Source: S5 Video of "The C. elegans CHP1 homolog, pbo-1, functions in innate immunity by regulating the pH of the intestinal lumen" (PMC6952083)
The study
The authors feed the nematode C. elegans a pH-sensitive dye, KR35, to follow acidity inside the intestine of living animals, and ask how intestinal pH relates to the gene pbo-1 and to bacterial infection.

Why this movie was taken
It shows one freely moving wild-type (N2) adult fed the pathogen Enterococcus faecalis (about 24 h according to the text), for comparison with animals on ordinary E. coli OP50 food and with pbo-1 mutants. KR35 (10 µM, fed for about 15-30 min) is strongly fluorescent in acid and non-fluorescent when deprotonated. Single panel, widefield fluorescence on a Leica M165FC stereomicroscope. Colour is a rainbow intensity map, not separate markers: black is least signal, blue low, red most. Recorded at 10 frames per second; clips are about 30 s. No clock or scale bar is visible in the first and last frames. The authors paused playback at one point and added an arrow; these are edits.

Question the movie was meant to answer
Where along the intestine is KR35 signal seen in a pathogen-fed wild-type animal, and does its position or brightness change over time?

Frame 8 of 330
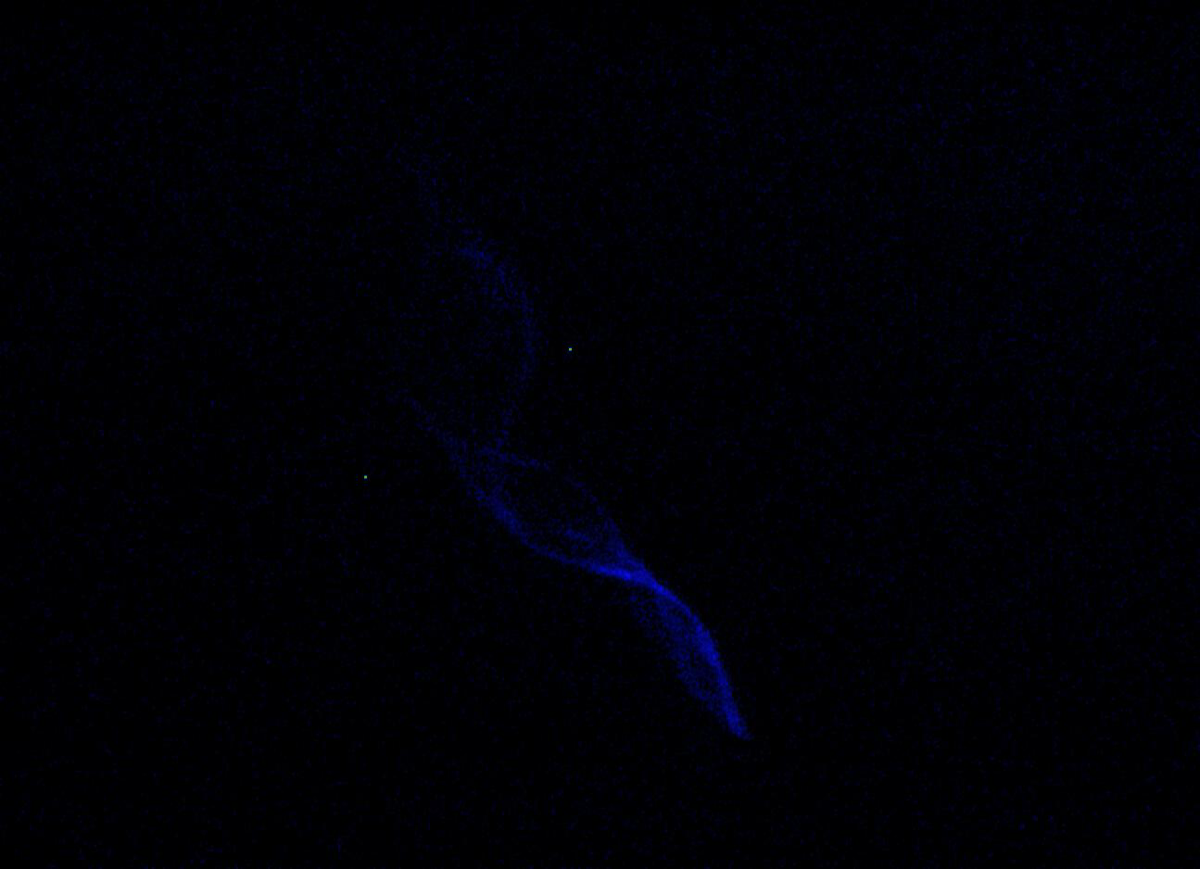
The intestine of *C. elegans* is a tube of 20 epithelial cells running from the pharynx to the rectum. The pharynx grinds bacteria and pumps them into the lumen, and the gut cells acidify it, largely through proton pumps on their apical membranes. Earlier work found the lumen more acidic toward the rear, with a rhythm tied to the defecation motor program: about every 45-50 s a calcium wave crosses the gut, protons leave the gut cells basolaterally to trigger posterior muscle contraction, and luminal pH shifts briefly, including acidification of the anterior gut. PBO-1, a calcineurin-B-like protein, probably supports this proton traffic by regulating sodium-proton exchangers. KR35 fluoresces in acid, so the experiment asks where the lumen stays acidic after feeding on *E. faecalis*, which colonizes the gut.

For the first 0.7 s the animal already shows two KR35-rich stretches that reach the middle of the scale, both in the brighter half of the body, which I cannot yet identify as front or rear. They probably mark more acidic lumen, though more dye would look the same. The whole outline then fades within 0.1 s as the worm is displaced and its positions blend into crossing outlines, so this loss is not alkalinization.

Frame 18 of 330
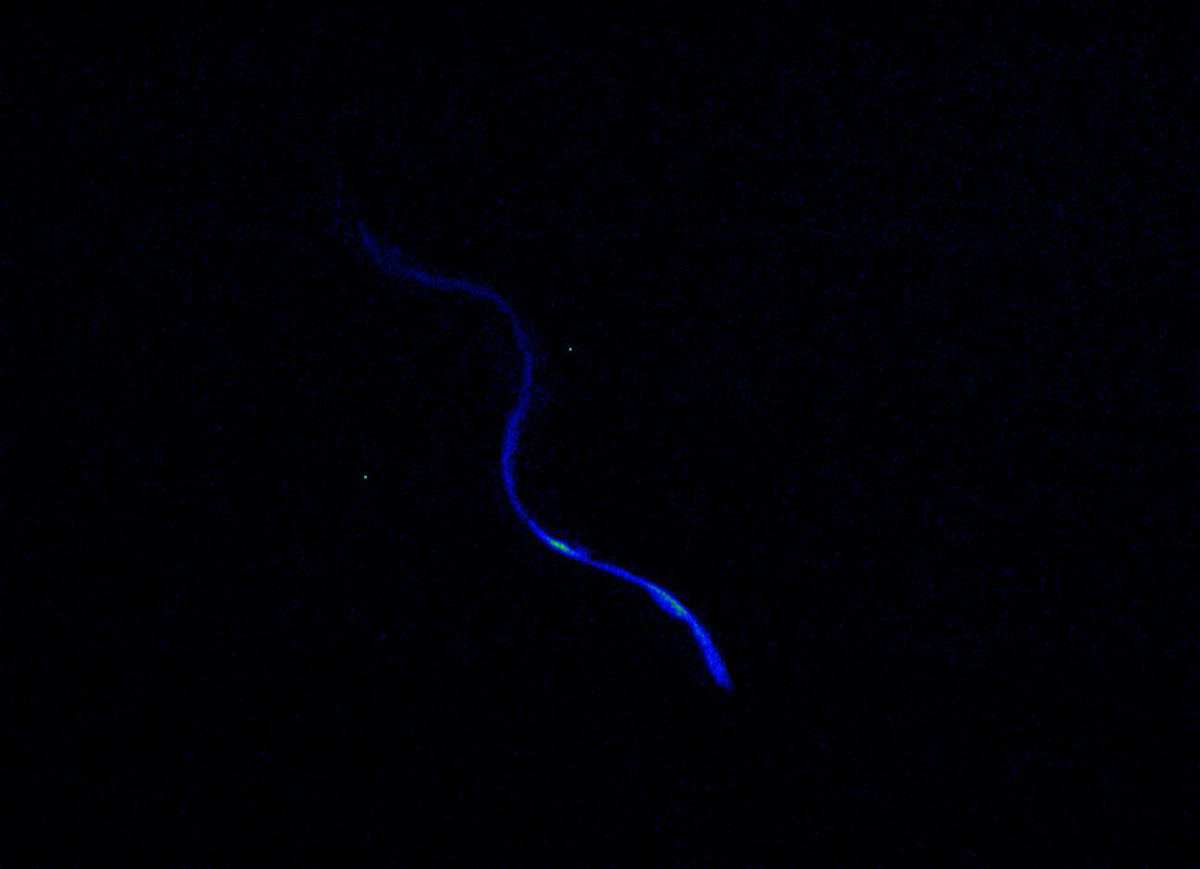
Both KR35-rich stretches are sharp again within 0.1 s of the displacement, one near the brighter end of the body and one about two-thirds of the visible length from the dimmer tip, each at the middle of the scale. They probably mark more acidic or more dye-rich parts of the lumen, since intensity alone cannot separate pH from dye amount.

Over the following second or so, both stretches keep roughly their spacing and move with the gut as the body-wall muscles drive the worm along its own sinuous track, dimmer end leading. This argues against a travelling pH wave; small brightness changes could come from bending or focus. If the worm is crawling forward, the dimmer end is the head and the brighter gut is posterior, matching the known acidity gradient, but reversal would produce the opposite reading.

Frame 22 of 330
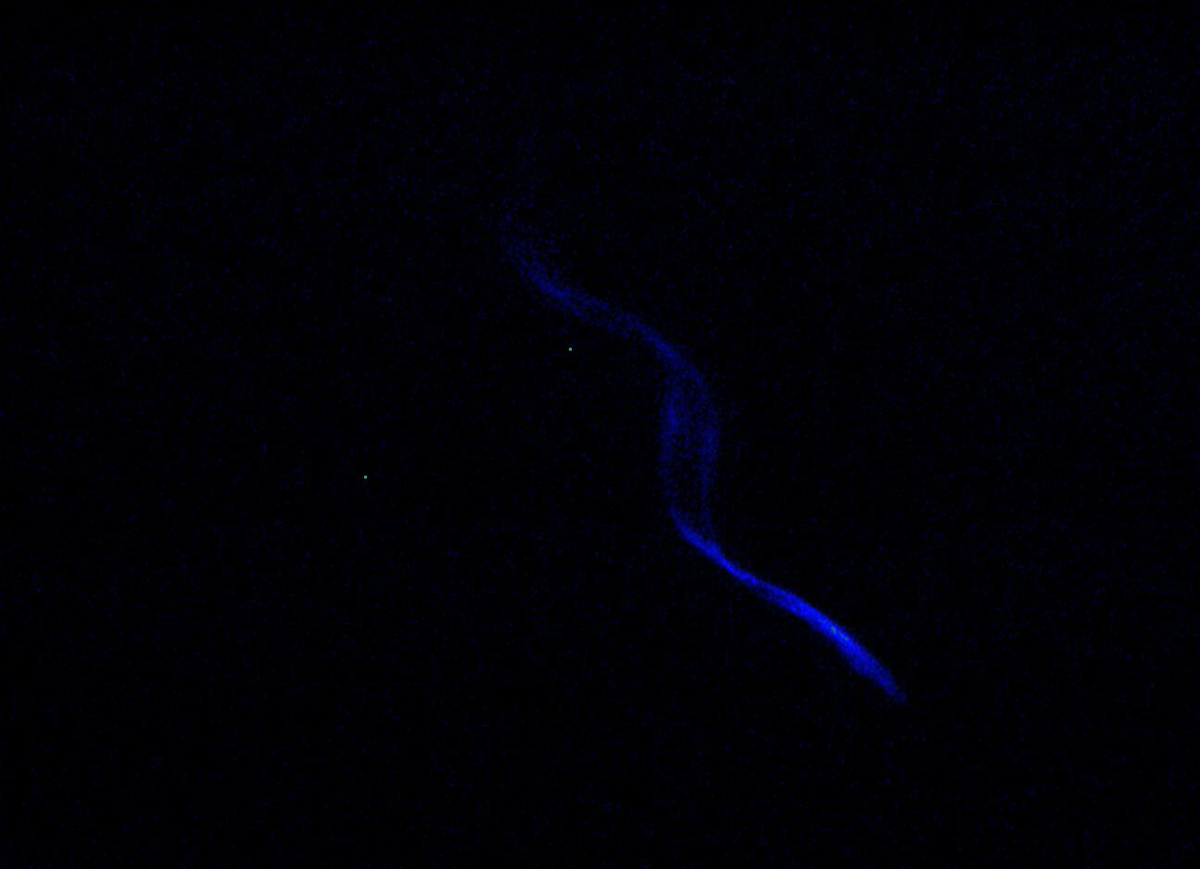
The gut's acid pattern stays essentially fixed over this roughly 0.4 s. The two KR35-rich stretches keep their places and spacing within the brighter half of the intestine for as long as the outline is sharp, and the dimmer half shows no new signal. Both stretches weaken as the animal is abruptly displaced and successive positions blend. The one nearer the brighter end then partly recovers before blending dims it again, while the farther one stays weaker. Loss and partial recovery within tenths of a second, in step with motion, argue for blur or focus rather than proton transport, so this is not evidence of alkalinization.

The displacement is probably not crawling. The worm shifts mostly as a unit, with little change in its bends, whereas crawling sends bends along the body. The plate was probably moved to keep it in view, so this shift toward the brighter side neither shows a reversal nor settles which end is the head.

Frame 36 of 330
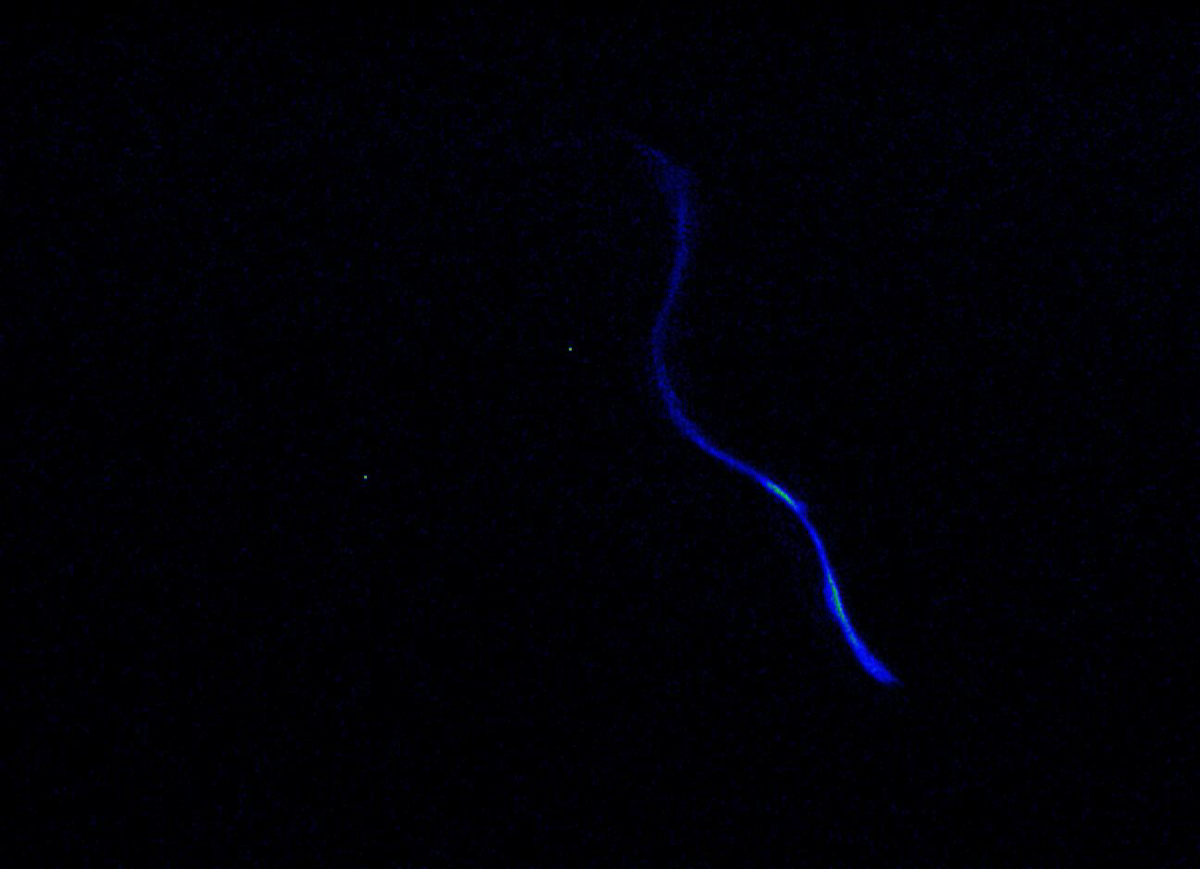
The gut's acid pattern has come through intact. Once the worm's postures stop blending, both KR35-rich stretches return at their former places, and for about a second they hold their distances from each other and from the brighter tip. This supports reading the earlier fading as blur rather than alkalinization. The stretch farther from the bright tip strengthens modestly. A change in bending or focus could explain that as well as acidification, and no signal spreads into the dimmer half.

The body-wall muscles are now driving real crawling. The dimmer end advances, swings sideways and forms a new bend, while older bends stay almost fixed on the agar as the body slides through them. Relative to the body, bends therefore pass toward the brighter end. The side-to-side probing suggests the dimmer end is the head, making the KR35-rich gut posterior, but reversal remains possible.

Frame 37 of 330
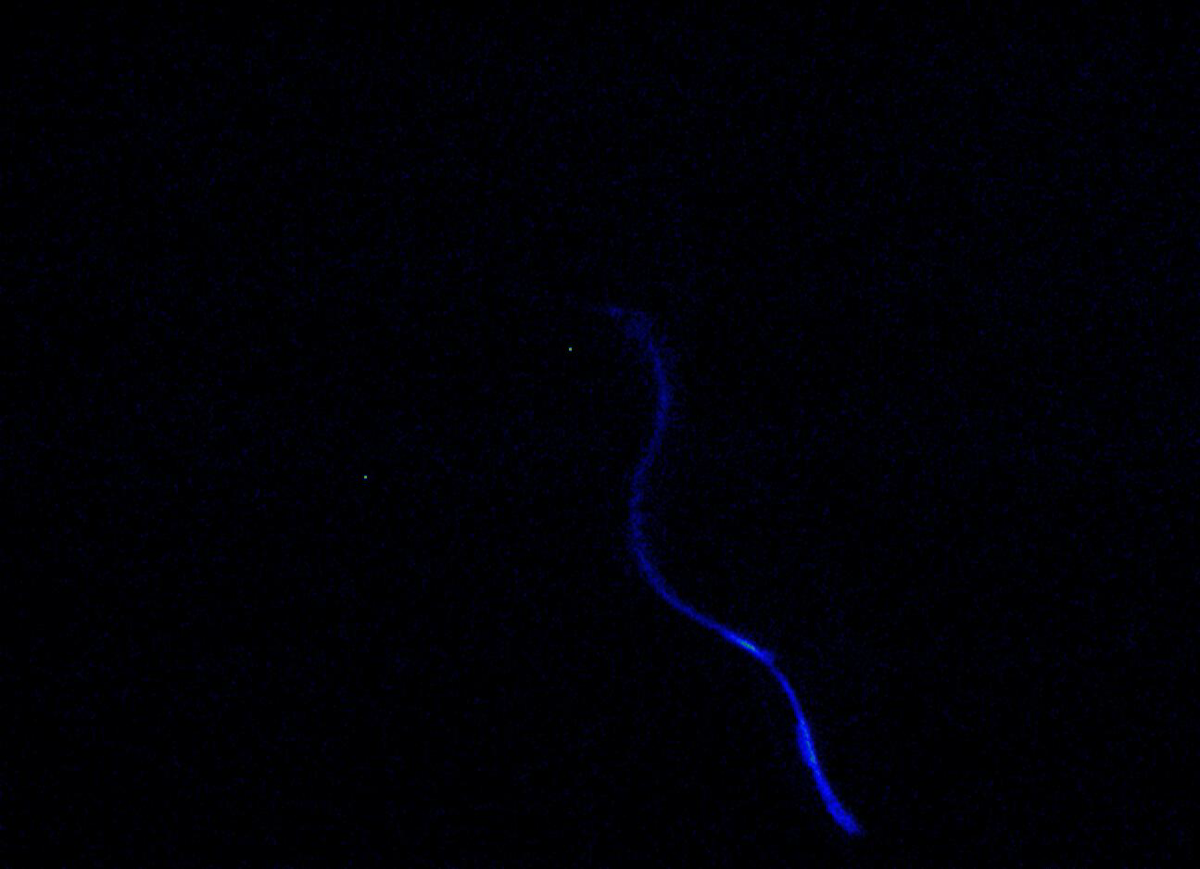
The gut's acid pattern most likely did not change in this 0.1 s step. Both KR35-rich stretches dim together, the one nearer the brighter tip slightly more, while the already weak half of the body also fades. They keep their spacing and places along the intestine. A whole-body loss this fast, coinciding with a sudden displacement, fits motion blur or a focus shift better than proton transport. Known luminal pH shifts in the defecation cycle take seconds and would be expected to affect particular gut regions.

The body-wall muscles cannot account for the displacement. The animal shifts by about a quarter of its visible length, towards its brighter end, with its main bends preserved. That is far faster than crawling, so the plate was probably moved again, and this is not a reversal. Only the faint dimmer tip changes posture, turning more sharply sideways. That is consistent with a probing head but too faint to settle the body's orientation.

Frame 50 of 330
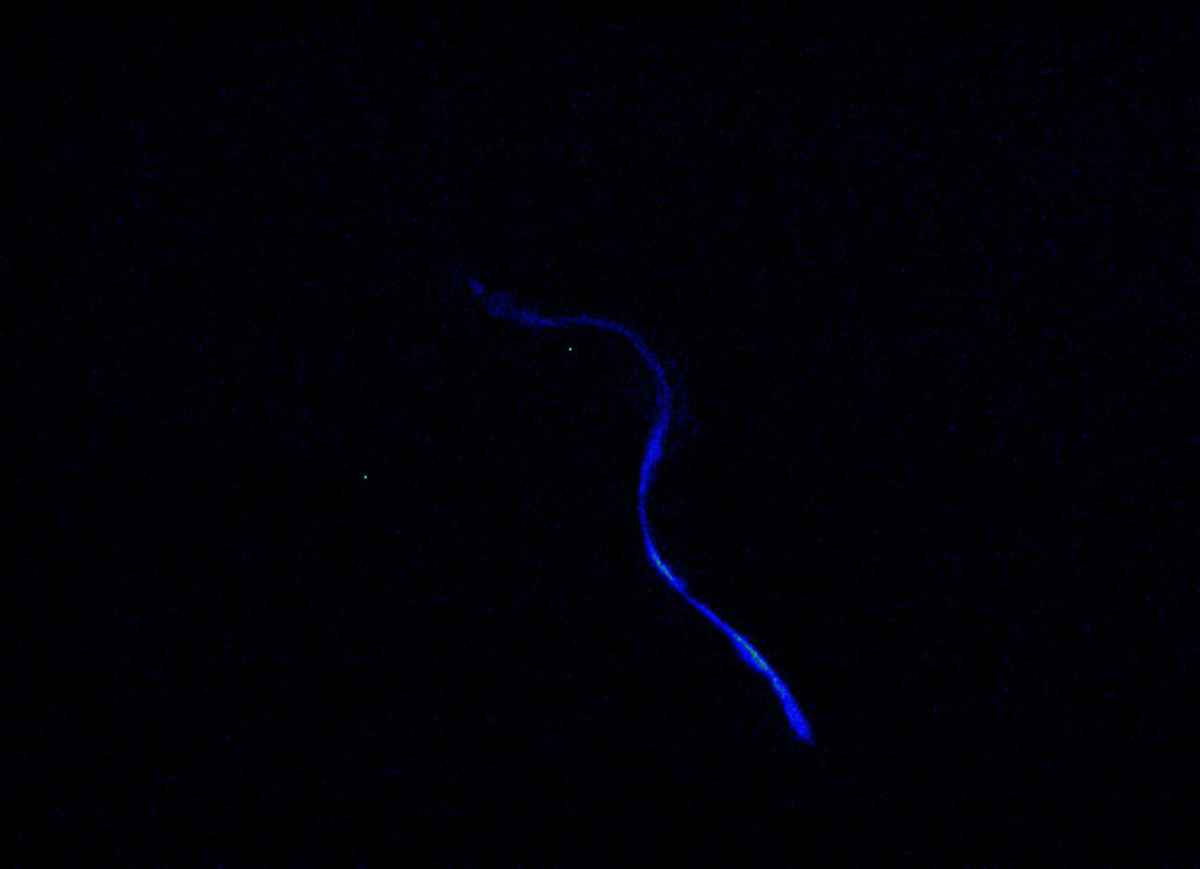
The gut keeps its two KR35-rich stretches, both still within the brighter half of the intestine, while the body-wall muscles drive about 1.3 s of steady crawling. Both recover within 0.2 s of the displacement and keep their distances from the bright tip, which supports reading the previous dimming as blur rather than lost acidity.

The body slides through nearly stationary bends with the dimmer end leading, and advances about a sixth of its visible length, a plausible crawling speed. The leading tip then adds a new bend. Sustained progress strengthens the case for forward movement and a posterior acid signal, though a long reversal is not excluded.

Late in the interval, a segment near mid-body brightens modestly, still low on the scale, as the stretch farther from the bright tip weakens slightly. Mild acidification or movement of luminal dye could brighten it, but the leading end also becomes clearer, so focus or body rotation is at least as likely. No travelling peak links these regions, so this is not evidence of a pH wave.

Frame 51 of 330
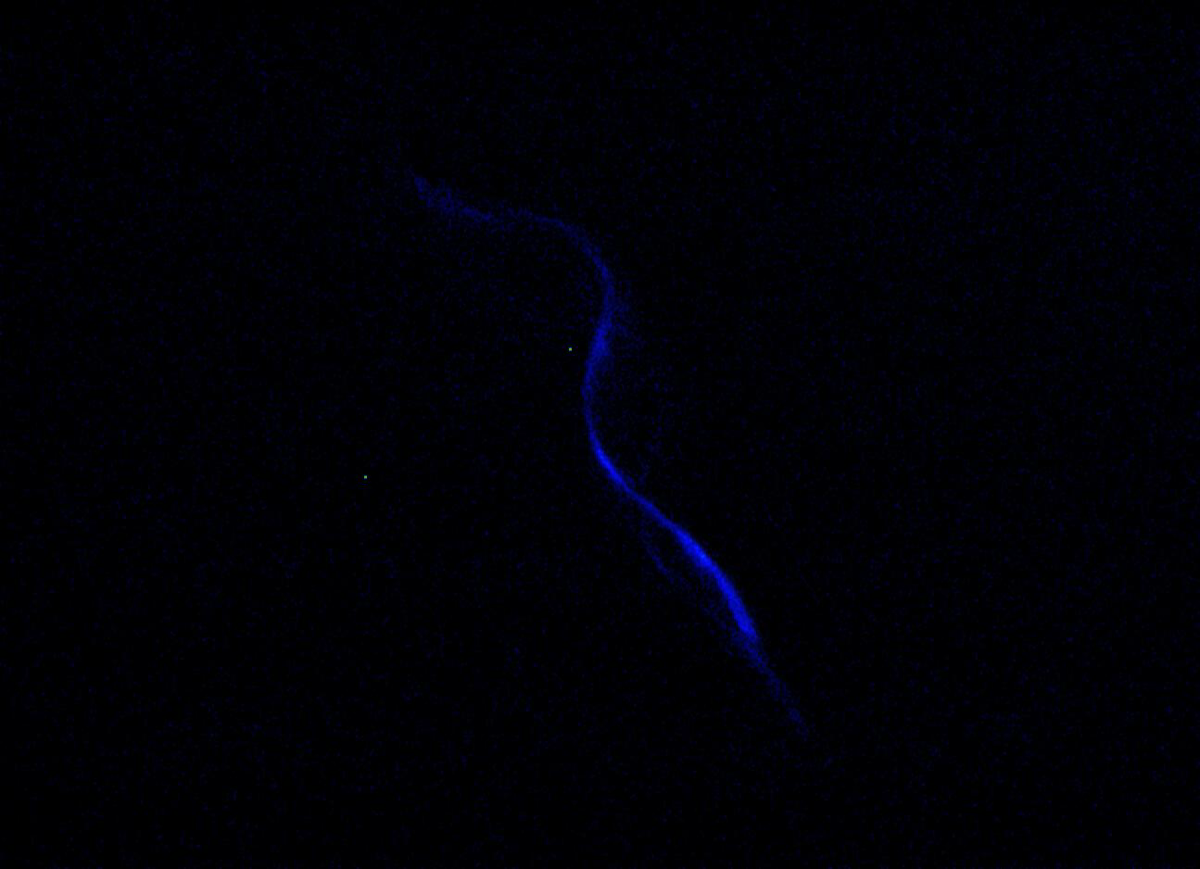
The gut's acid pattern probably did not change in this 0.1 s step. Both KR35-rich stretches drop from mid-scale to low together, and the mid-body segment and the leading end fade too, yet each keeps its place along the intestine. Loss along the whole body at once fits signal split between successive positions better than proton transport, as in the earlier displacements.

The body-wall muscles did not produce this move. Bends, bright stretches and both ends shift by the same amount, about a fifth of the visible length, with posture preserved, whereas crawling would slide the body along its bends. The plate was probably moved again. This time the shift runs roughly toward the dimmer, leading end, so it could be mistaken for a forward lunge, but it adds nothing on which end is the head.

The faint streak beyond the brighter tip lies where that tip was just before, so it is residual image, not gut contents being expelled.

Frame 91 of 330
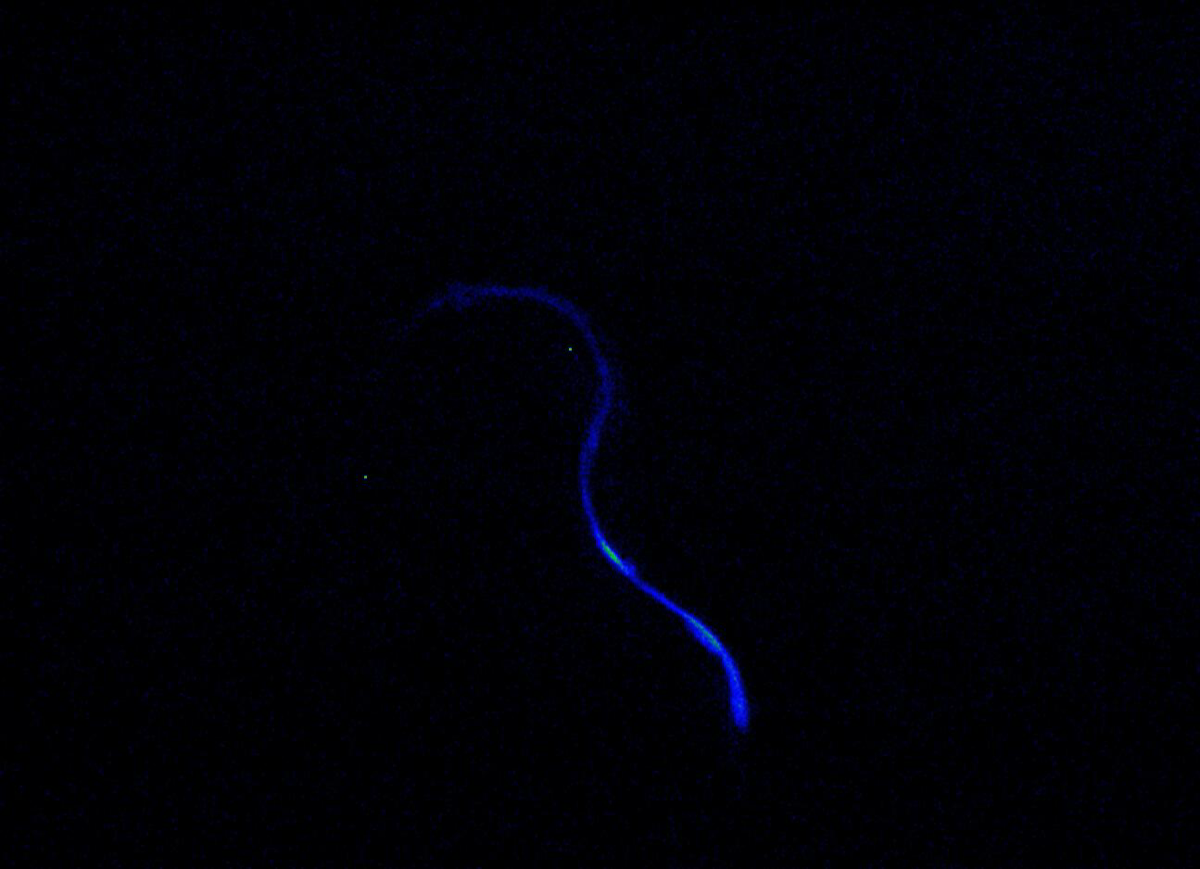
The worm crawls forward a little, pauses for about half a second after another abrupt, probable plate shift, then reverses for about 1 s and resumes slow crawling dim end first. During the reversal its body slides brighter end first by roughly a seventh of its visible length: the dimmer end retracts and a new bend forms near the brighter tip. It then slides back along nearly the same path. In *C. elegans*, AVA-type command interneurons typically drive such short reversals. Their brevity here, and a faint swelling behind the dimmer tip that could mark the junction of pharynx and gut, strengthen the case that this end is the head and the KR35-rich gut is posterior.

The stretch nearer the tail stays at mid-scale once blending ends. The farther one fades over the first second or so, stays low until late in the reversal, then regains mid-scale within about 0.7 s. The segment near mid-body does the opposite, brightening as that stretch fades and fading as it returns. This exchange between neighbouring parts of the gut suggests acidic fluid or dye shifting back and forth between them, though a changed bend or rotation could mimic it. The signal does not spread into the anterior third.

